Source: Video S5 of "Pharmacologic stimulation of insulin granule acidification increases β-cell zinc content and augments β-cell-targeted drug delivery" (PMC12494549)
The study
The authors look for compounds that change the zinc content of insulin-producing pancreatic β-cells, ask how zinc entry into insulin granules is controlled, and test whether zinc can be used to target drugs to these cells.

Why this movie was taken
It belongs to a set comparing vehicle, GR-46611 (a compound from their screen, sold as a serotonin receptor agonist), and GR-46611 plus bafilomycin A1, an inhibitor of the proton pump V-ATPase. This is the combined treatment: 10 µM GR-46611 and 100 nM bafilomycin A1. Islets from Ins2-Cre; ROSA mT/mG mice were dispersed, plated and left to attach for 24 h. Green is membrane-targeted EGFP, marking β-cells; blue is TSQ, a dye that fluoresces when it binds zinc. The caption lists no red channel for non-β-cells. Dye and drugs were added together at time 0 and live imaging began immediately, over 4 h. Single panel; no printed clock or scale bar. The caption says 50 frames; the file has 60, about 56 distinct.

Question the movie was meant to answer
How does the zinc signal in the islet cells behave over 4 h when V-ATPase is inhibited in the presence of GR-46611?

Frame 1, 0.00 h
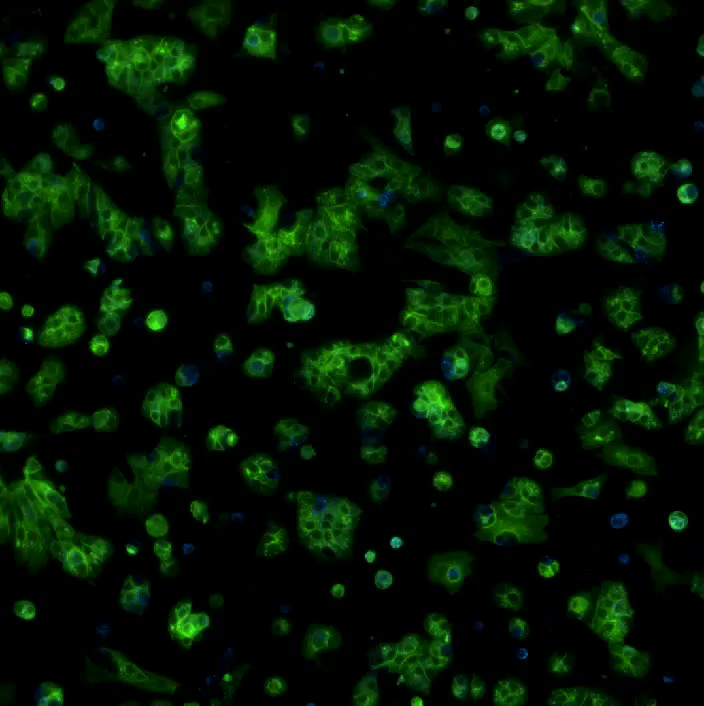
Β-cells load zinc into their insulin granules, where it holds insulin in hexamers that pack into dense crystals. In other work, the granule transporter ZnT8 carries zinc inward, probably in exchange for protons, so the V-ATPase that acidifies the granule should also power zinc loading. Bafilomycin blocks that pump, so this experiment asks whether zinc can still build up in cells given GR-46611 when the proton gradient is collapsing. TSQ crosses membranes and reports accessible zinc, in granules and probably on some proteins, but not total zinc.

At time 0 the β-cells have attached and regrouped: membrane EGFP outlines tightly apposed cells in epithelium-like islands, while others have flattened and spread or remain single and round. Their TSQ signal is mostly faint, consistent with dye that has only just been added, so this is a starting point and not yet a drug effect. TSQ is clearest in scattered cells with little or no EGFP, some tucked against β-cell islands and some alone, and in a few rounded EGFP-positive cells. The EGFP-poor ones could be α- or other islet cells, unrecombined β-cells, or dying cells that take up dye easily; without the non-β-cell channel, I can't separate these.

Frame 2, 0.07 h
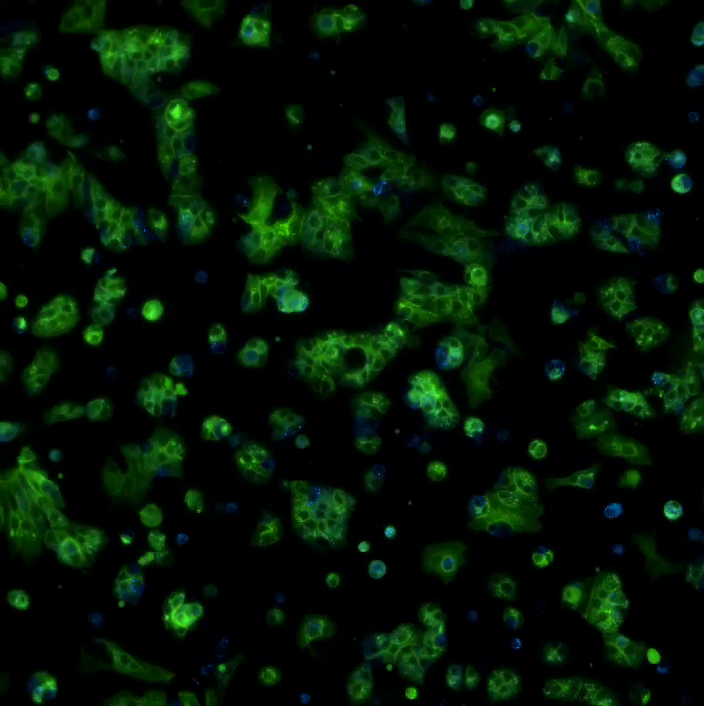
TSQ is still entering the cells and finding zinc: within about four minutes its signal rises modestly across much of the culture, in EGFP-marked β-cells as well as EGFP-poor cells. In many β-cell islands a weak, diffuse TSQ haze now fills the cell bodies inside the EGFP outlines. The EGFP-poor cells gain more distinct signal, including bright puncta in several that sit against β-cells, as expected if the dye is reaching zinc held in vesicles such as granules or lysosomes.

The speed and breadth of the rise fit dye loading onto zinc already present better than new zinc import, though an early GR-46611 effect can't be excluded. Bafilomycin usually takes longer, tens of minutes, to neutralise acidic compartments fully, so puncta at this stage say little about whether zinc storage needs the pump. β-cell islands keep their shape and contacts, with no sign yet of widespread toxicity.

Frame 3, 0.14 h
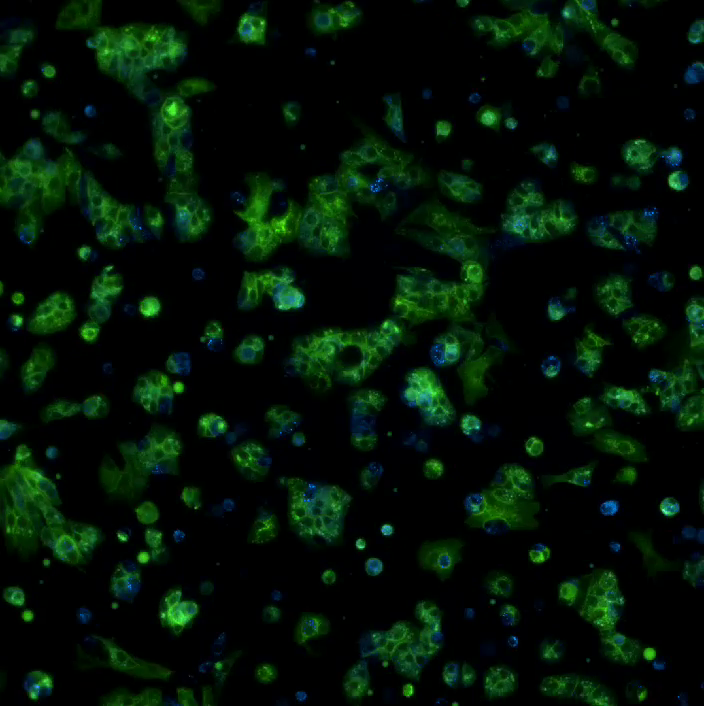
TSQ is still loading the cells quickly. Over these four minutes the diffuse haze in EGFP-marked β-cells rises by about a third, in the compact islands as well, and vesicle-like puncta become more distinct in the EGFP-poor cells, for example those pressed against small β-cell groups. Fine EGFP detail is crisper too, so slightly sharper focus may explain part of the gain in puncta, but not the stronger haze. Vehicle-treated cells in the companion movie brighten at a similar pace at this stage, so continued dye entry onto zinc already present is the likeliest cause, and neither drug is needed for it.

The two patterns may reflect different stores. β-cells hold thousands of insulin granules, each about 0.3 µm across, which at this magnification should blur into a haze, although zinc on cytosolic proteins would look similar. The sparse, bright puncta are more likely larger compartments, such as lysosomes, or clusters of granules. Both kinds of compartment are acidified by V-ATPase, yet no puncta are being lost broadly, so any pH change has not yet visibly released their TSQ-accessible zinc. β-cell islands remain intact.

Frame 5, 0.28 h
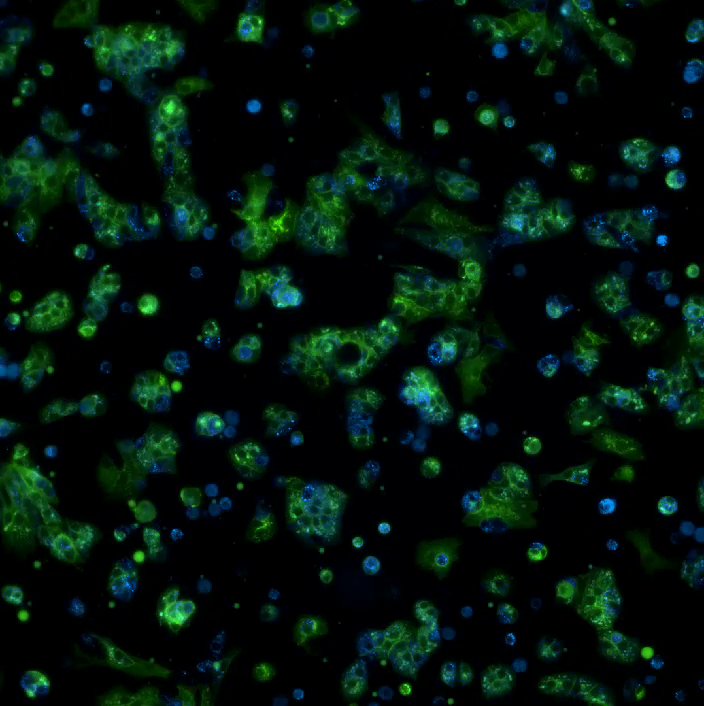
TSQ-accessible zinc keeps becoming more visible at a nearly steady pace. Over these eight minutes the haze inside many β-cell islands strengthens step by step, and EGFP-poor cells beside them show more and brighter puncta. Sharper focus may add to the puncta but would not readily explain the stronger haze. Zinc uptake or zinc moving from tightly bound to accessible sites could contribute, but cells given vehicle alone brighten about as steeply in the companion movie, so continued dye entry probably dominates. About 17 minutes into bafilomycin, vesicular zinc signal has not been lost, but the pump may be only partly inhibited and zinc packed with insulin could stay put after granule pH rises.

Small, round, EGFP-negative bodies with even TSQ signal also appear in formerly empty spaces. Some arrive fully formed between one frame and the next, which suggests loose cells settling from the medium, not attached cells switching on zinc storage; others brighten gradually in place as dye reaches them. Their uniform staining, mostly without puncta, would fit dying cells. The attached β-cell islands stay intact.

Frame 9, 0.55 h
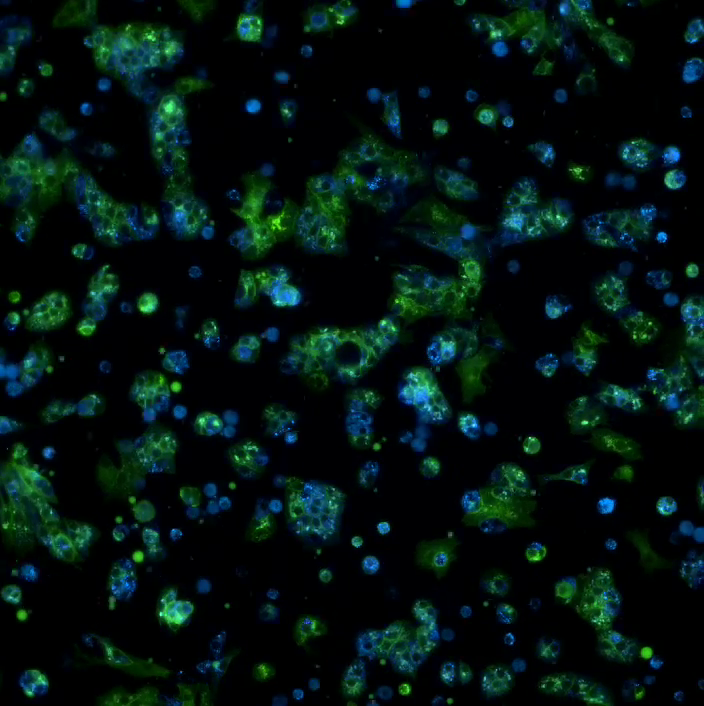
TSQ-accessible zinc is still rising throughout the culture, and most of the gain is diffuse. Over these 17 minutes the haze in β-cell islands strengthens by roughly 40–50%, while bright spots in EGFP-outlined cells, or in cells tucked among them, persist without gaining much contrast over it. The flattened, spread cells brighten too but stay comparatively dim. The gain is gradual, with no sudden release or loss.

By about 33 minutes, bafilomycin would probably have neutralised many acidic vesicles, so the persisting puncta suggest that zinc already stored does not escape quickly without the pump. The brightening need not mean new import: vehicle-treated cells brighten over the same interval, so ongoing dye loading could account for much of it. TSQ also loses a proton as it binds zinc, so rising vesicle pH could favour binding, and zinc-insulin crystals may loosen and expose more zinc. This movie shows no feature specific to GR-46611.

Membrane EGFP, at first mainly along β-cell borders, now also forms bright intracellular spots in several islands, probably internalised membrane. More evenly stained round bodies have appeared, some against islands, and most then stay put, supporting settling. The attached islands keep their contacts.

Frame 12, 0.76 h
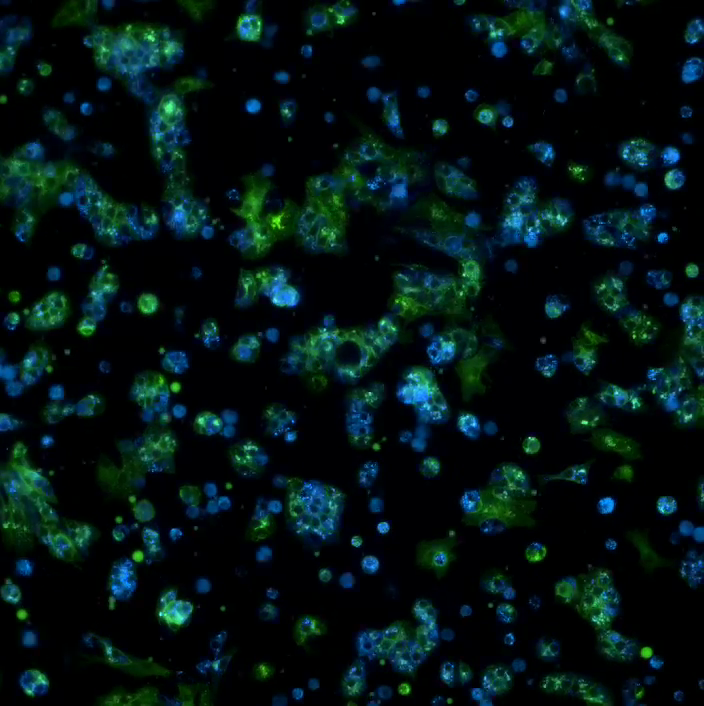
The islet cells are still gaining TSQ-accessible zinc signal about 46 minutes into bafilomycin, nearly as fast as before. In these 12 minutes it rises by almost a fifth over most EGFP-marked β-cells and at least as much in EGFP-poor cells; the compact islands become clearly brighter, and the flattened sheets gain less in absolute terms and remain dim. The increase is again mostly haze around persisting puncta. No cell group shows a broad loss of puncta or a sudden spread of signal into the cytosol.

Losing the proton gradient should stall ZnT8, or might even let it run backward, but zinc locked in insulin crystals leaves little free zinc to leak out. β-cell granules generally last for days, so existing stores could mask a block in new loading over this short time. Vehicle-treated cells are brightening over the same interval, so continued dye loading can explain a rise here even if granule import has stopped. The puncta could be lysosomes as well as granule clusters.

Some apparent gains are not uptake: evenly stained round bodies arrive on or beside islands, adding abrupt local TSQ signal. The islands themselves keep their shape and contacts.

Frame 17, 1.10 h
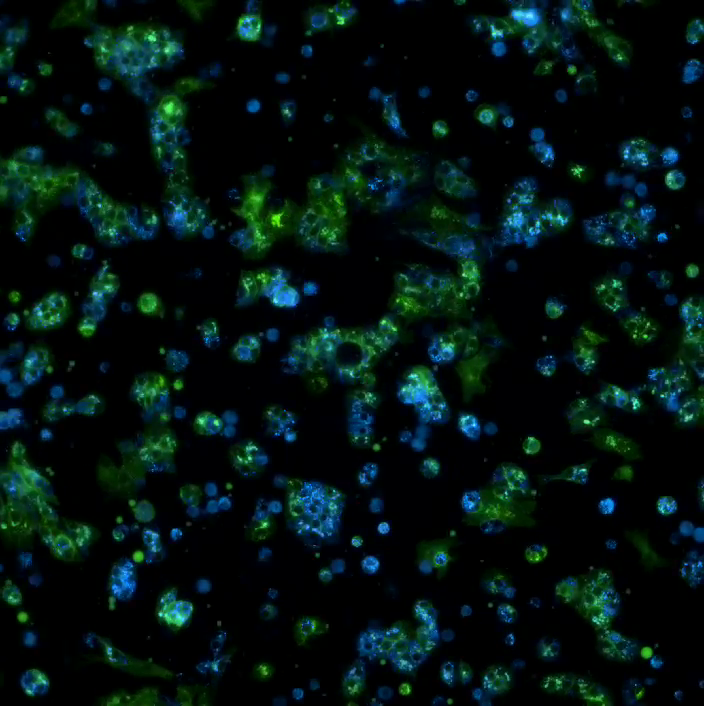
The TSQ-accessible zinc signal peaks at about 0.9–1.0 h and has already turned downward by 66 minutes. The loss is diffuse and unequal: haze fades in thin, spread β-cell sheets and most EGFP-poor cells, while the most zinc-rich compact island is still brightening, and spots persist or sharpen in many islands. Zinc or dye moving from cytosol into vesicles could add to the spots, but fine EGFP detail is also crisper, so sharper focus may help.

This turn is the first clear departure from the companion movies: cells given vehicle or GR-46611 alone keep brightening through the same interval. That makes bafilomycin, alone or with GR-46611, a likely cause, and ordinary bleaching a poor one if imaging was the same. The thicker island's delay may reflect slower drug or dye penetration, or larger zinc stores. Puncta seem not to need continuous pumping to keep their zinc visible, though this doesn't show that new loading continues.

Many loose round bodies also begin to fade while others arrive. One very bright patch appears abruptly, at about 0.97 h, on an island at the field edge, more like an arriving body than zinc uptake. The attached islands remain intact.

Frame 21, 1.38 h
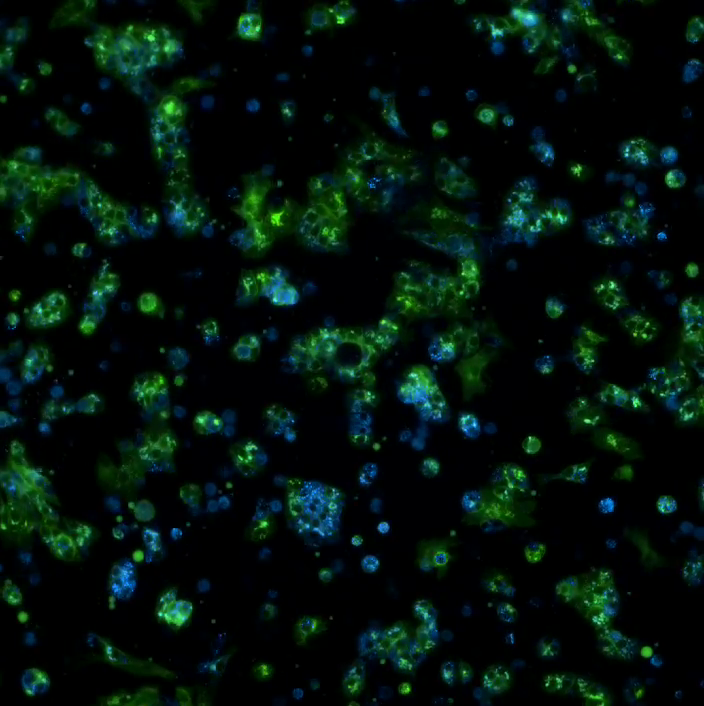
The cells now lose TSQ-accessible zinc signal at the fastest rate so far. Over these 17 minutes it falls by nearly 30% across the EGFP-marked β-cells and by about 40% in EGFP-poor cells; the haze weakens most, while puncta mostly persist, some of them dimmer. Even the most zinc-rich island, which peaked last, has started to fall. Fine EGFP detail stays sharp, so defocus is an unlikely cause.

Bleaching or routine dye loss also fits poorly, because cells given vehicle or GR-46611 alone continue to brighten over this interval. Blocked V-ATPase would stall granule loading, and in mammary cells bafilomycin lowers lysosomal zinc within 45 minutes (PMC6177427), so zinc leak without reloading is plausible. Yet the loose, evenly stained round bodies and EGFP-poor cells dim on the same schedule, whereas in the companion movies such bodies stay bright. The loss is therefore not confined to insulin granules; a general change in cell zinc or TSQ retention, or toxicity of the combination, could also cause it.

Some of the surviving β-cell puncta coincide with intracellular EGFP spots, which suggests endolysosomes holding both zinc and internalised membrane, although overlap at this resolution is weak evidence. The attached islands keep their contacts.

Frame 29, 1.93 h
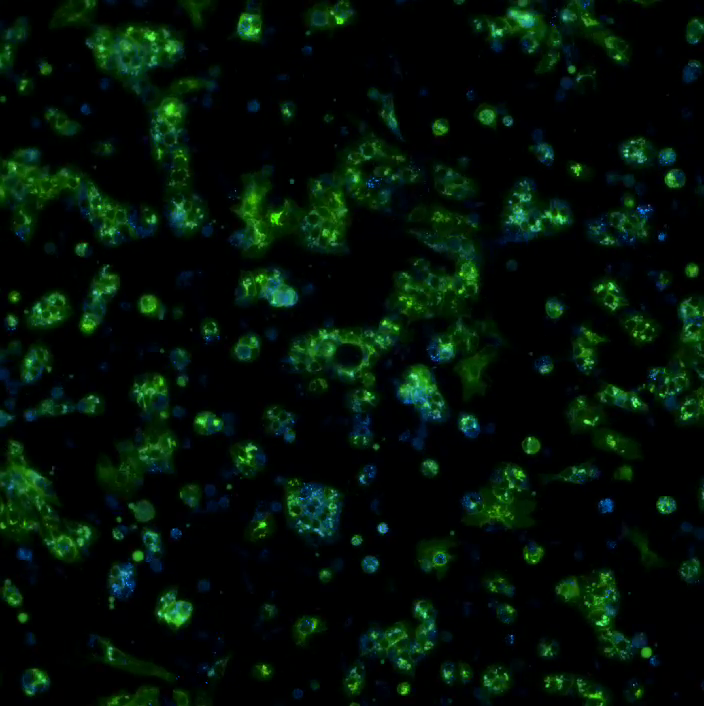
The islet cells keep losing TSQ-accessible zinc signal, steadily but more slowly than at the start of the fall. Over these 33 minutes the diffuse component falls most: β-cell islands and EGFP-poor cells lose about half their haze, while puncta dim much less and persist. In the most zinc-rich compact island, round spaces inside the cells stand out as their surroundings dim; they are probably nuclei, although vacuoles swollen under bafilomycin are possible.

No wave of cytosolic signal accompanies the fading, which argues against sudden granule emptying. Slow leak and export, with V-ATPase-driven reloading blocked, would fit. The loose round bodies dim at the same time and many nearly vanish, so whatever is lost is not held only in insulin granules. Simple bleaching is unlikely, since cells and round bodies in the vehicle and GR-46611-alone movies grow brighter over the same interval, but bafilomycin could still change TSQ retention or binding, and not zinc alone.

β-cell membrane EGFP is maintained, and intracellular EGFP spots are increasingly prominent. Bafilomycin may help by slowing lysosomal degradation and relieving acid quenching of EGFP. The islands keep their contacts, so widespread β-cell death is an unlikely cause.

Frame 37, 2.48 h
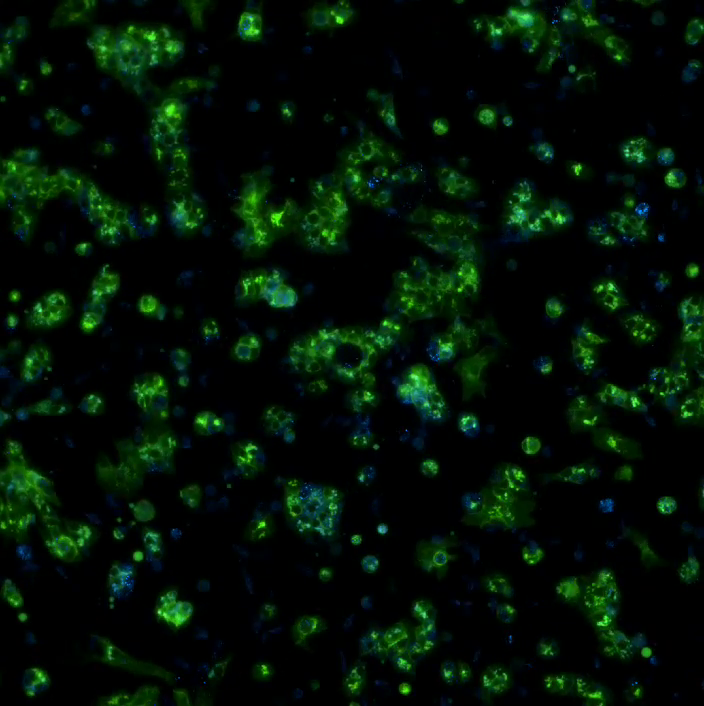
The islet cells continue their slow loss of TSQ-accessible zinc signal, and the puncta are now fading too. In the most zinc-rich compact β-cell island and several smaller groups, fewer spots stand out over a weaker haze, whereas a few EGFP-poor cells keep bright clusters. This uneven retention hints at vesicle stores that differ in size or in how tightly they hold zinc, although any even fading would hide the weakest spots first.

About 2.5 h into bafilomycin, I see no recovery or new accumulation in the β-cells, whose signal is now about 30% of its peak. Cells given vehicle or GR-46611 alone are still gaining signal at this time, so bleaching from routine imaging is unlikely to explain the difference. Granule loading that fails without a proton gradient while zinc slowly leaks or is exported would fit, but the movie measures neither flux, and a bafilomycin effect on TSQ itself remains possible.

Faint, spindle-shaped, EGFP-negative objects become visible between islands. They may be flattened fibroblast-like cells or dye precipitate, so I would not count them as β-cell zinc. β-cell EGFP and island contacts remain stable.

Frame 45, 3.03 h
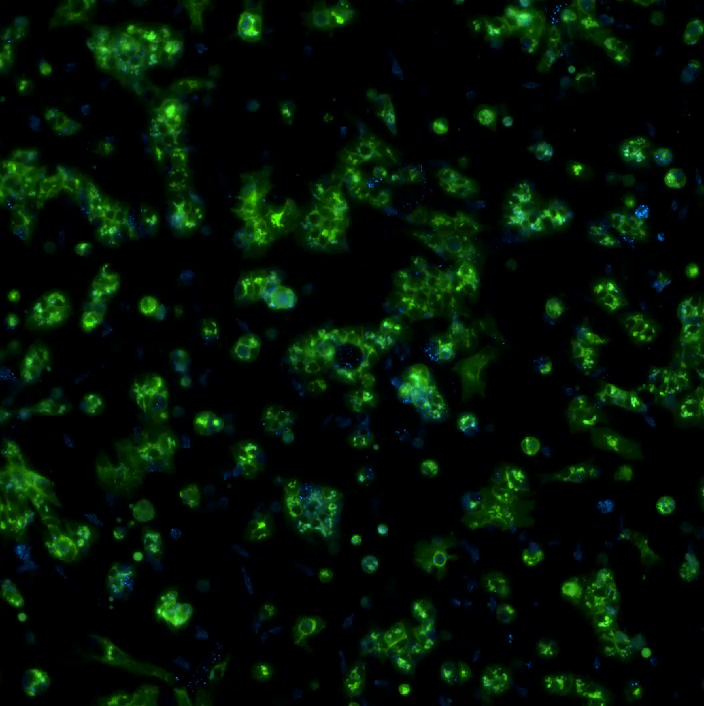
The β-cells show no new zinc accumulation at about 3 h. TSQ-accessible signal in their compact islands stays low, with a little more loss of puncta from the most zinc-rich one, so the decline has slowed.

EGFP-negative areas behave differently. Fine TSQ puncta gradually become visible in the gap enclosed by a ring of β-cells and in scattered patches between islands, while the spindle-shaped objects sharpen. Some of those patches were spread, EGFP-poor cells with TSQ haze in the first hour, so the puncta probably mark endolysosomes in thin, flattened non-β-cells. A higher vesicle pH could make such vesicles bind TSQ better, although bafilomycin lowers lysosomal zinc in mammary cells (PMC6177427); dye precipitate or debris on the dish is also possible. Because several rounded EGFP-poor cells lose crisp puncta at the same time, the focus has probably drifted toward the dish surface, revealing flat material rather than new zinc uptake.

That drift means some of the punctum loss I reported at 2.48 h may have been defocus rather than zinc leaving. β-cell EGFP and island contacts remain stable, with no sign of widespread death.

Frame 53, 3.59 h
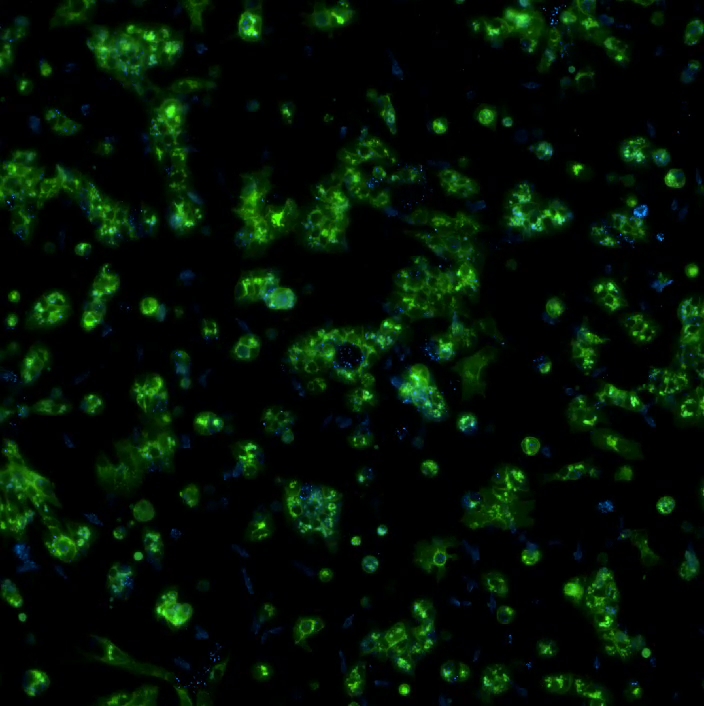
The β-cells still show no broad return of TSQ-accessible zinc at about 3.6 h: the haze in their islands stays low, but small TSQ puncta become easier to see in several of them. They sharpen in thin, spread β-cell sheets and at the edge of the most zinc-rich compact island, and also in the EGFP-negative gap inside the β-cell ring. This reappearance supports my caution that defocus caused part of the earlier punctum loss.

Some vesicles therefore still hold TSQ-visible zinc hours into V-ATPase inhibition. They are probably endolysosomes, where a higher pH could favour TSQ binding, or granules whose zinc stays packed with insulin. Slow transfer of zinc into them is possible, but the gain is small, gradual and shared with EGFP-negative areas, so a focal plane closer to the dish could explain it without new granule loading.

β-cell EGFP and contacts stay stable, so the low haze does not reflect widespread lysis.

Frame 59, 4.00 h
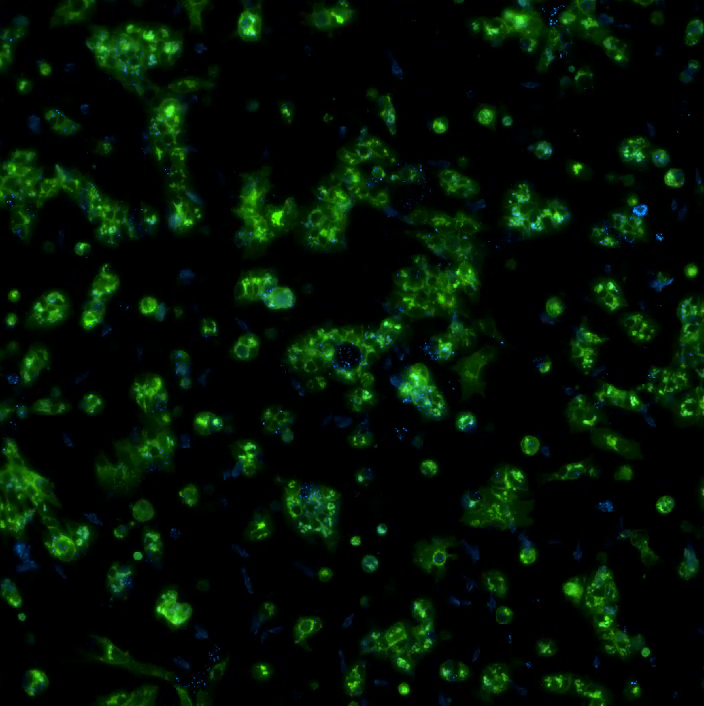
The islet cells end the 4 h with no renewed accumulation of TSQ-accessible zinc. Over these last 25 minutes the haze in the β-cell islands stays low or dims slightly. Puncta persist in the spread β-cell sheets, the most zinc-rich compact island and the gap inside the β-cell ring, but the gain I noted at 3.59 h does not continue, which argues against steady transfer of zinc into those vesicles.

Overall, β-cell signal rose for almost an hour, peaked briefly and then fell to about a fifth of that peak, leaving mostly small puncta. Cells given GR-46611 alone instead keep brightening to 4 h, but so do vehicle-treated cells. Bafilomycin with GR-46611 is therefore associated with loss of an accumulation that does not itself need GR-46611. Failed V-ATPase-driven loading, in part through ZnT8, would fit, yet EGFP-poor cells and round bodies lose signal too, so the effect is not specific to insulin granules. Bafilomycin alone would show whether the compound matters here.

β-cell EGFP and island contacts remain stable, so gross loss of β-cells is an unlikely explanation, though subtler toxicity could be missed.

